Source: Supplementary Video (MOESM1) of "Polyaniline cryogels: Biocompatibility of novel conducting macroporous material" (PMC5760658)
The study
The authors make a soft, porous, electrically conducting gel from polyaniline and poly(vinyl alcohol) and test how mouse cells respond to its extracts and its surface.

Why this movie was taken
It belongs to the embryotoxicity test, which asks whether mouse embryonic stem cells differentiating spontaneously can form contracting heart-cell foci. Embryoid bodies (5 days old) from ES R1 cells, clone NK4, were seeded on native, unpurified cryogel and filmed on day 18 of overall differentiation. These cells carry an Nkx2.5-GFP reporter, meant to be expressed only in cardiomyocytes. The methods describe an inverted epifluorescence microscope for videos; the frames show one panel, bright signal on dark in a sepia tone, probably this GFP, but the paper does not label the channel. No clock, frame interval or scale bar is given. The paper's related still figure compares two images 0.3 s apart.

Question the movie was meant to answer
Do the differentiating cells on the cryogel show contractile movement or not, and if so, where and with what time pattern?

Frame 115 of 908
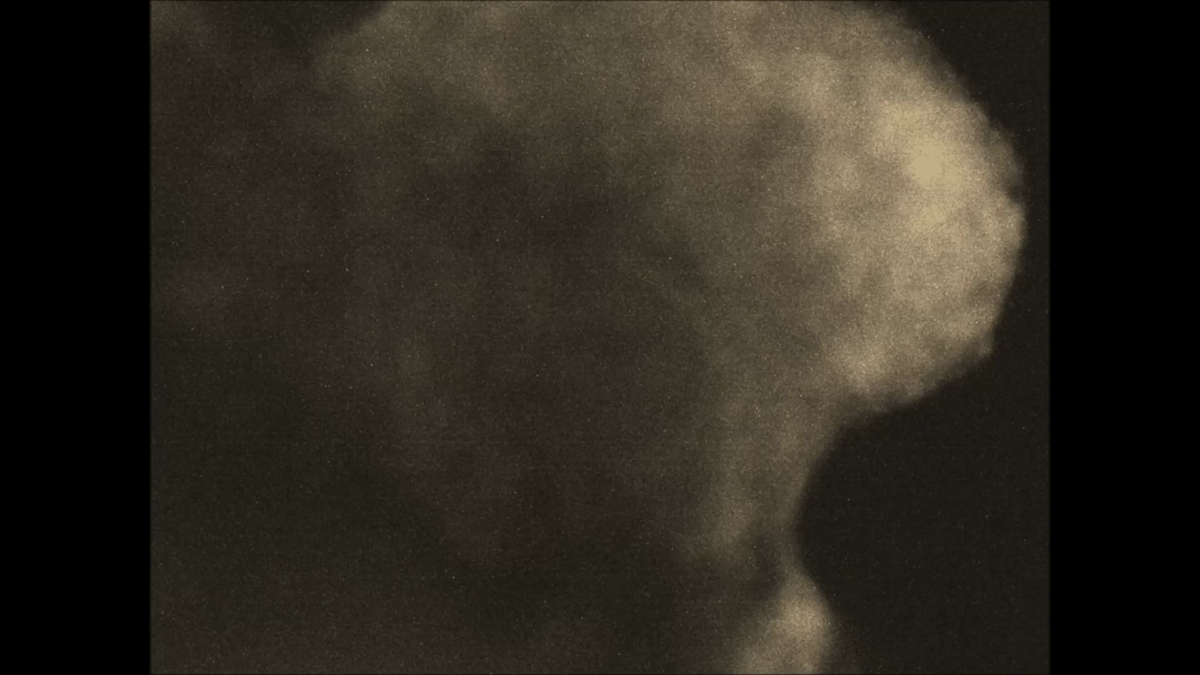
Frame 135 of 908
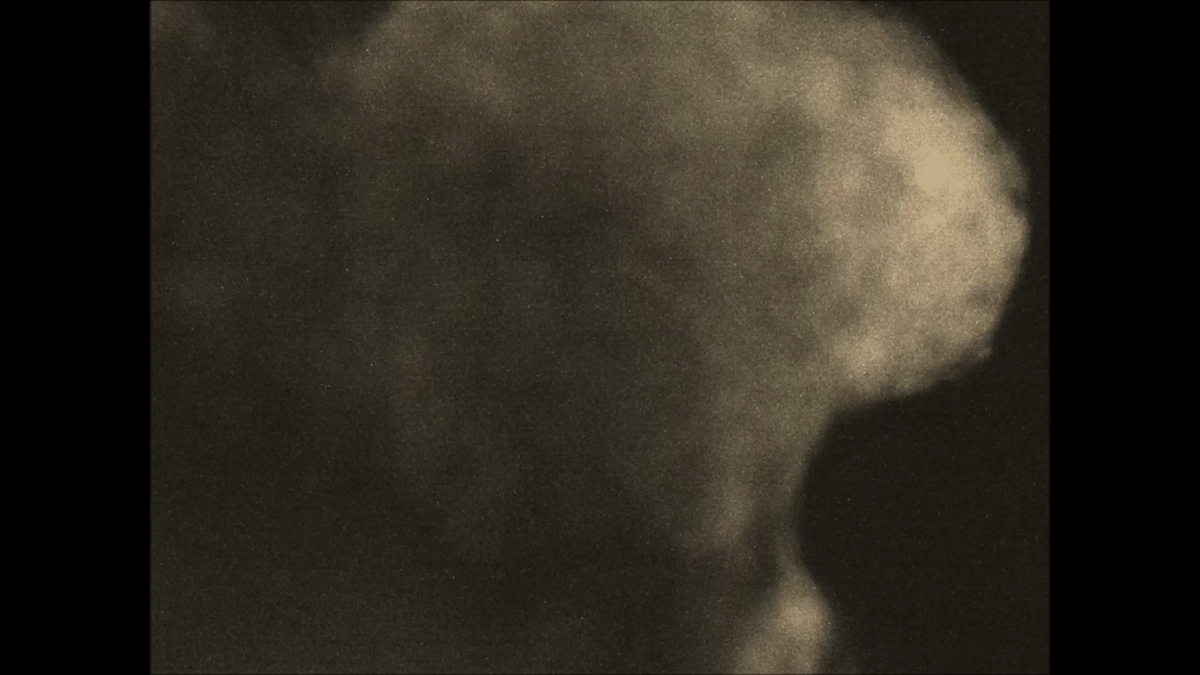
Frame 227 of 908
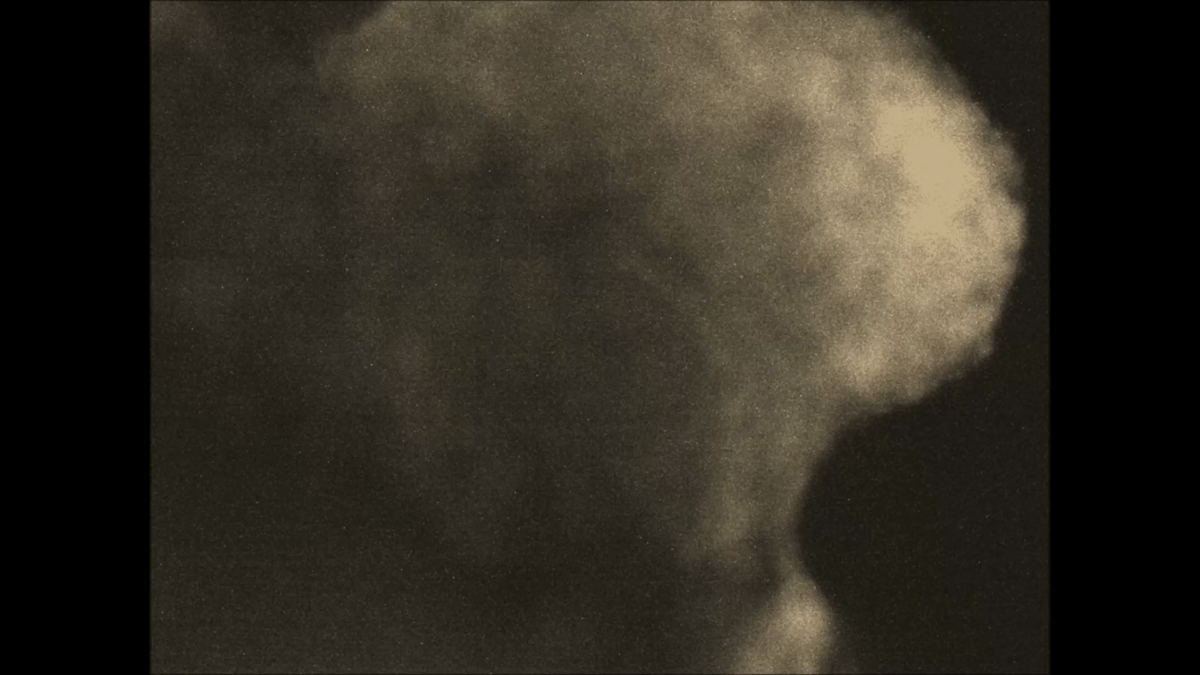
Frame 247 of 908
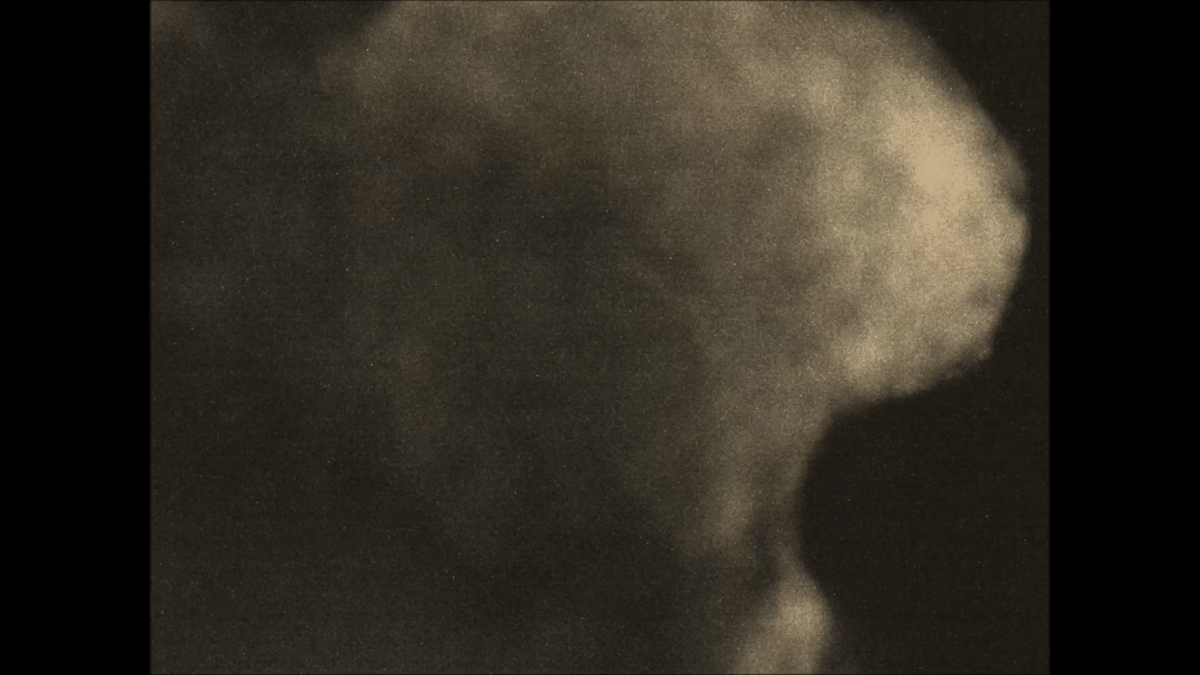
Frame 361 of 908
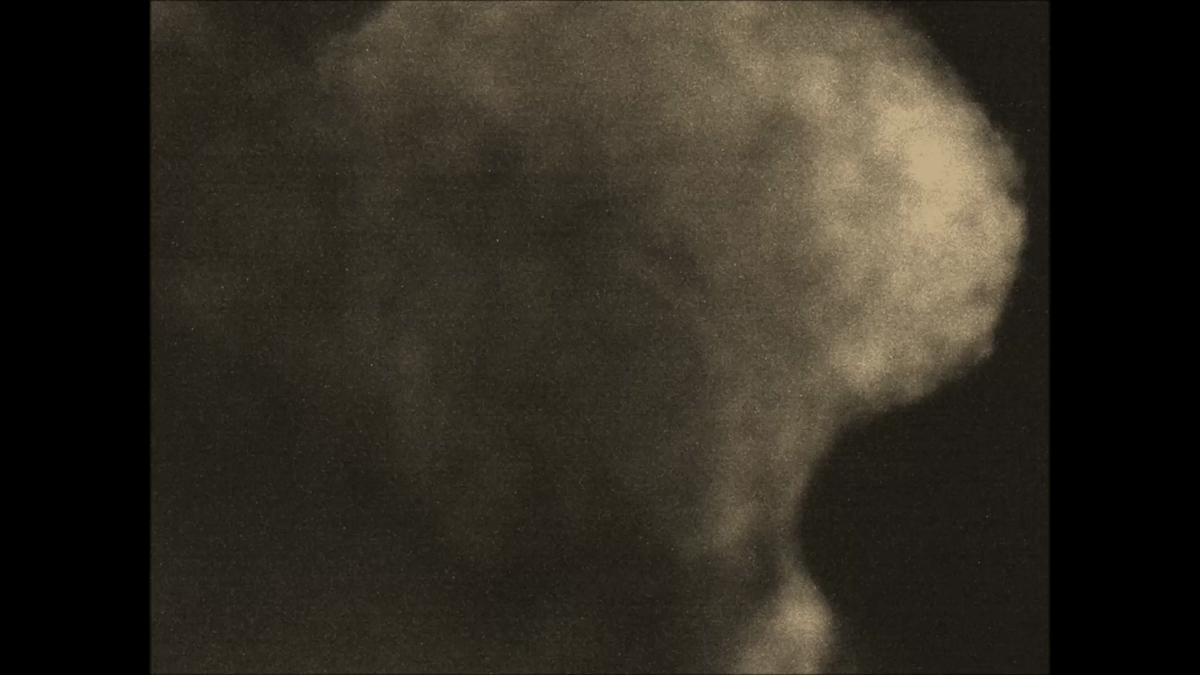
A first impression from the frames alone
Beat interval shortens progressively, then plateaus, in an otherwise unbroken rhythm. Seen in frames: the gap between strokes falls from roughly 69 frames (63 to 135) through about 58, 56, 49, 48 and 45 to near 40 by about frame 523, then stays at 38 to 45 to the end. No beat is skipped. The decline is smooth and settles, unlike random beat-to-beat variation. The first gap (opening stroke to 63) may be no longer than the second, but the opening beat is cut off. Established knowledge: warming, recovery from handling, medium change and intense light can all change pacemaker rate. Inference: the pacemaker may be relaxing to a new steady state after a perturbation near the start of filming. The background does not mention a changing rate, and it would complicate any single beat rate quoted from this assay.

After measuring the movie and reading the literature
Heart-cell clump speeds up, then settles
In the one available movie, one beating clump of mouse stem-cell-derived heart cells on a conducting gel appears to speed up by roughly 65 to 70 percent over its first ten or so beats and then hold a fairly steady rate, but the movie has no clock and does not show why.

One lobe of Nkx2.5-GFP embryoid-body tissue on polyaniline cryogel contracts twenty times in the paper's only movie, and the gaps between contractions shrink before levelling off. There are no timestamps, no control and no second movie, so neither the cause nor the true seconds can be tested.

The file repeats each camera picture, leaving 89 pictures in 908 frames at a fixed playback cadence. Six tracked edges give gaps of 6.5, 6.7, 5.8, 5.3, 4.9, 4.6, 4.5 and 4.1 pictures, then 3.8-4.5. A quiet neighbouring region hardly moves. The first reader's series is right, including the doubt about the opening beat: the first gap is no longer than the second. A fall followed by a plateau fits far better than a line or a constant rate, but exponential, sigmoid and broken-line shapes are close when all gaps are used. The plateau wavers by about 5%.

Sampling is sparse, four to seven pictures per beat. A camera that slowed, or a faster rhythm seen stroboscopically, could imitate acceleration; both predict that stroke duration and the delay between regions shrink with the gap. The delay stays at 0.57 and 0.56 pictures, though alone this is only about a two-sigma test. Stroke duration scales as the gap to the power 0.11 +/- 0.09 rather than 1, and the method recovered planted stretching in 12 of 12 simulations. Evidence the other way: forcing equal stroke amplitudes raises the power to 0.40 with a worse fit, and stroke area and raw width do fall. A partial camera contribution remains possible. Brightness and noise are flat. The strobe explanation needs strokes of about 0.1 s and a very short exposure.

I therefore favour a real rate increase, about 80%, taken mainly from the rest between contractions. If a picture is 0.34 s, the rate rises from about 26 to 45 beats per minute and strokes last 0.35-0.48 s, near published calcium peaks from this laboratory. Strokes also weaken, and the resting edges drift by 1-1.5 pixels, so the preparation was not stationary.

Warming, handling, illumination, pacemaker warm-up and chance wander all remain open. Temperature sets rate in human cells. GFP-only mouse embryoid bodies did not respond to weak blue light. Another conjugated polymer under light does accelerate human cells, but nothing here marks light onset.

The paper states equal frequency on plastic and gel without a number, and Figure 6 is one difference image. The result is unreported there, ordinary in kind and seen in one focus; its use is as a caution against quoting one rate from this movie.

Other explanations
1. Camera interval lengthening during recording: about 12% for all or most of the effect. For: no timestamps; area and raw width shrink somewhat; gamma 0.40 with amplitudes forced equal. Against: gamma 0.11 +/- 0.09 with free amplitudes; lag unchanged; tissue brightness (138.7 to 138.0), background (26.1 to 26.5) and noise flat. A fixed playback cadence cannot exclude it.
2. Aliasing, true rate 2.5 falling to 2.2 Hz, i.e. really slowing: about 4%. For: close to the laboratory's usual 2 Hz and to a cooling dish. Against: predicts gamma 1; needs whole strokes of 0.076-0.127 s; with an exposure as long as the picture interval it would leave only 16-29% of the motion and a stroke filling 66-78% of the cycle, whereas 19-28% is observed. With an exposure of 10% of the interval blur does not exclude it.
3. Frame-picking noise on a constant rhythm: under 1% (constant AICc -2.9 against -46 to -50).
4. Brightness artefact: the jump at frame 501 (tissue 138 to 156) follows most of the shortening; excluded as cause of the trend.
5. Slow random wander of rate that fell by chance within this record: about 15%, included in the biological share. One settling in one focus cannot reject it.

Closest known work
Nearest opened: PMC6426906, mouse ES embryoid bodies with beating-frequency traces over time. Light accelerates JellyOp bodies within a 20 s pulse; GFP-only controls show no beating-frequency response (309 nW/mm2). Same preparation type; differs in having a known trigger and controls. It argues against light alone, though epifluorescence is probably brighter.
PMC10098744 (opened): human iPSC cardiomyocytes, 0.49, 0.62, 1.04, 1.31 Hz at 24, 28, 32, 36 C; steady states after 10-20 min, not a transient.
PMC10797444 (opened): red light on a conjugated polymer raises hPSC-cardiomyocyte rate (+67% against +17% on glass, only the former significant); different polymer and cells, with control.
PMC5347996 (opened): same laboratory, ES R1 cardiomyocytes, about 2 Hz, peak 0.4-0.5 s; averages only.
PMC8633008 (opened): video beat frequency of mouse embryoid bodies, per condition. PMC6042741 (opened): mouse ESC cardiomyocytes, 1.3-1.7 Hz.
PMC6773847 and PMC8178324: abstracts only.
Left as new: only that this one focus shows an unreported settling of rate inside a short recording used as a beating assay.

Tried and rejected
Whole-frame difference as beat signal: dominated by brightness changes and repeated pictures. Whole-picture peak picking: quantised to 10-12 frames. Full stretching (camera slowing or aliasing): fits worse, with positive control. Forcing equal stroke amplitudes: gamma 0.40, kept as a result against my reading but a worse fit. Straight-line or constant intervals. Exposure drift: flat brightness and noise. Searches for gradual rate increase, light effects and video aliasing in such cells found no matching report; ten searches cannot prove absence.

